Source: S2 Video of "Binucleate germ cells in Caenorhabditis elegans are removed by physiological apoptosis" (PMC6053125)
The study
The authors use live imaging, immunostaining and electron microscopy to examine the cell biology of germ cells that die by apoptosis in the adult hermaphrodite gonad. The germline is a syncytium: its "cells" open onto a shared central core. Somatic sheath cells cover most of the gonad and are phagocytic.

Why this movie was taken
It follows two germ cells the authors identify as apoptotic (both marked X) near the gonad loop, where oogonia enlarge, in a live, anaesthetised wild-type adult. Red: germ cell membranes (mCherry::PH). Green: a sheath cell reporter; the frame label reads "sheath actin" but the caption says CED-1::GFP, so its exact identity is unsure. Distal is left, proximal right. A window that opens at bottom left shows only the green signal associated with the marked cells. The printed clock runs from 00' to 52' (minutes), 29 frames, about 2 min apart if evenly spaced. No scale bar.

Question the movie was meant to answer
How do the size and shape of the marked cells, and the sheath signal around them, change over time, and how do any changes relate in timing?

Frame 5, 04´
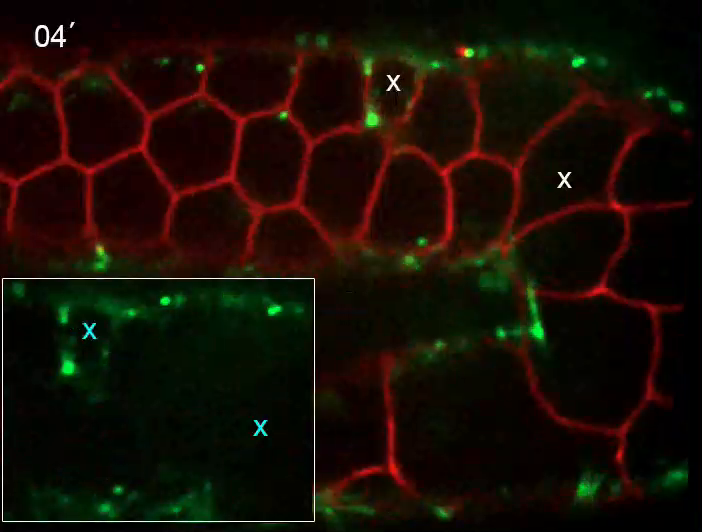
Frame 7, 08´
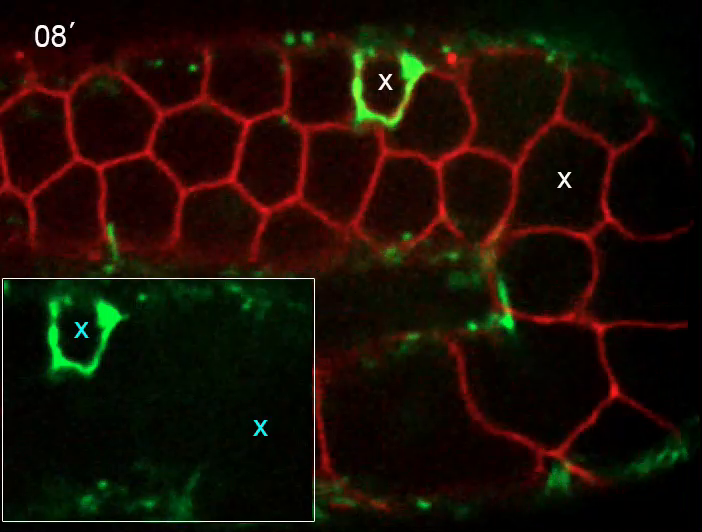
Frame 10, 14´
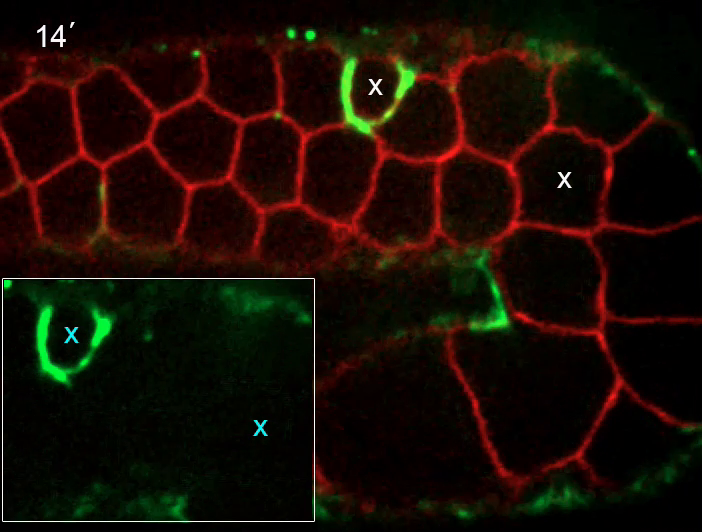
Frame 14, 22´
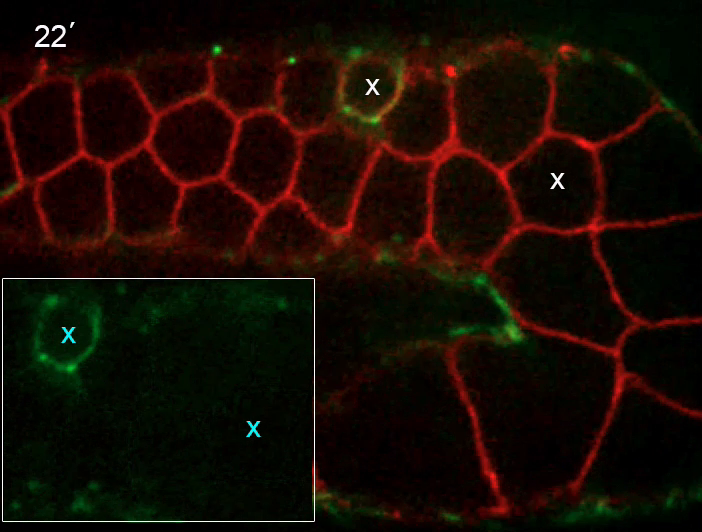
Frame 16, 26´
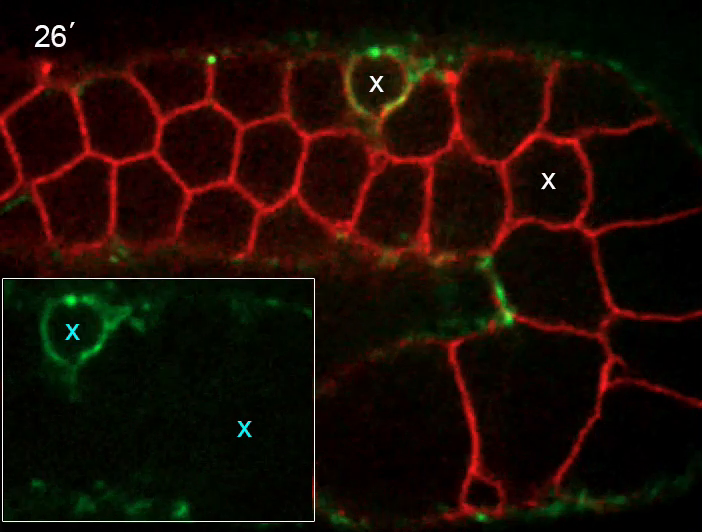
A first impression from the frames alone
Sheath reporter around one enclosed corpse rises and falls about three times. Seen: a bright cup at 08' to 16', a faint ring at 20' to 22', a bright beaded ring at 24', near loss by 32', partial recovery, bright outer arcs at 46' to 48', then loss at 52'. The corpse persists with little size change. The 24' return is the strongest case, because signal at the bend hardly changes and bleaching cannot restore signal. Inference: actin may assemble repeatedly, CED-1 may cluster and recycle repeatedly, or a first engulfment attempt may fail to seal and be retried. If so, one loss of signal is not a reliable marker of phagosome closure. Focal shifts make the last cycle weaker evidence.

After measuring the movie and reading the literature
Corpse wrap dims, then briefly brightens again
Around one dying worm germ cell, the signal from the cell that is swallowing it rises, fades for about four minutes, returns briefly as a nearly complete beaded ring and fades again; a claimed third return cannot be separated from changes of focus.

The deciding tests cannot be run: the movie is one optical plane, with no closure marker and no confirmed reporter, and only 1 of its 2 marked cells is followed through a loss of signal. What follows concerns that one corpse.

Sheath cells wrap and digest dying germ cells. The first reader saw the wrap signal rise and fall about three times. I traced the corpse boundary and measured green around it. It reaches about 150 by 8', falls to 55-57 at 20-22', doubles to 121 at 24', and declines to 19 at 32'. A cruder annulus agrees. Peak 1 is clipped in the display.

The 22-24' return is not an imaging change shared by the field: bend and bottom sheath, corpse membrane and diameter hardly move, and bleed-through is constant. With the corpse masked out, the surrounding membranes match across this step better than in all but one of 25 frame pairs, although green changes most there. Against this, haze steps up between 20' and 22', matching into the dim frames is ordinary, and the fade from 24' to 26' has the worst match of all. The return peaks in one frame.

The third rise fails. It is weak and partial, and from 32' corpse green follows corpse red (rho 0.79, p 0.004), as focus drift would produce. So this is one dip and return, not an oscillation.

The first signal is a cup with a dim outer side; the second is a nearly complete ring whose outer side outlasts its core side. I read this as two-step wrapping, perhaps sealing (about 35%). The outer side at 24' is, however, no brighter than at 8'. A small axial shift (about 30%) and renewed recruitment (about 25%) remain open. Failed engulfment has no direct support.

The reporter is more likely CED-1::GFP by the strain list, yet the fixed CED-1::GFP figures show a continuous sheath line that the movie lacks. Neither other movie opened has a sheath reporter.

The paper's relevant figures, including Figs 1, 2, 4, 6, 8, S1 and S2, show no dip and return, and no passage found describes one. The nearest opened result is the two waves of PtdIns(3)P on worm corpse phagosomes. New here is only a possible second gathering of a sheath reporter on one gonadal corpse. The caution that signal loss need not mean closure is fair, but not demonstrated. A z-stack movie with CED-1 and a sealing marker would decide it.

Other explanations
1) Small axial shift through an uneven wrap. For: single plane; haze step between 20' and 22'; ordinary match into the dim frames and worst match at 24' to 26'. Against: nothing around the corpse changes much across 22-24', red membrane and diameter are steady. About 30% for the second rise, about 70% for the third.
2) Repeated recruitment of CED-1, or an actin flash, on one phagosome. For: beads all around at 24'. Against: no second CED-1 or actin wave in passages read; reporter unresolved. About 25%.
3) Failed first attempt and retry. Nothing shows withdrawal; a faint ring stays and size is constant. About 5%.
4) Gain, bleaching, saturation or bleed-through. Against: flat references and constant G/R. About 5%.

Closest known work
Nearest opened: PMC3260314, PtdIns(3)P on worm corpse phagosomes in two waves: strong for about 15 min, gap about 10 min, then weaker until degradation. Same: two waves on one corpse, second weaker. Differs: lipid sensor, timings from embryos, longer gap, lasting second wave. Left as new: a dip and return of a sheath reporter (CED-1 or actin) on one gonadal corpse, in one plane.
Also opened: PMC2751444, CED-1::GFP ring timing by z-series in embryos, ACT-5::GFP leaves after engulfment, no return in passages read. PMC6107108, uses pseudopod fusion (GFP::moesin), not signal loss, as the start of maturation. PMC3656144, mCherry::ACT-1 and CED-1::GFP coexist on gonadal corpses, still images; mean corpse duration 29 min. PMC7262594, fly macrophages, no equivalent in passages read. PMC4523610 on sealing was not available. Mammalian phagosome actin flashing is recalled from memory, not retrieved.

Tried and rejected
Rejected: gain or laser change, bleed-through, lateral drift, repeated frames (only frames 1-3), corpse resizing (55-65 px), three equal cycles. Tests that did not help: edge sharpness hardly varies even in hazy frames, so it is uninformative; green against corpse red is positive in every segment. Section matching has no known z step to calibrate it, so it bounds gross refocus only. Could not be run: z-stack total, closure marker, a second corpse followed through a fall.

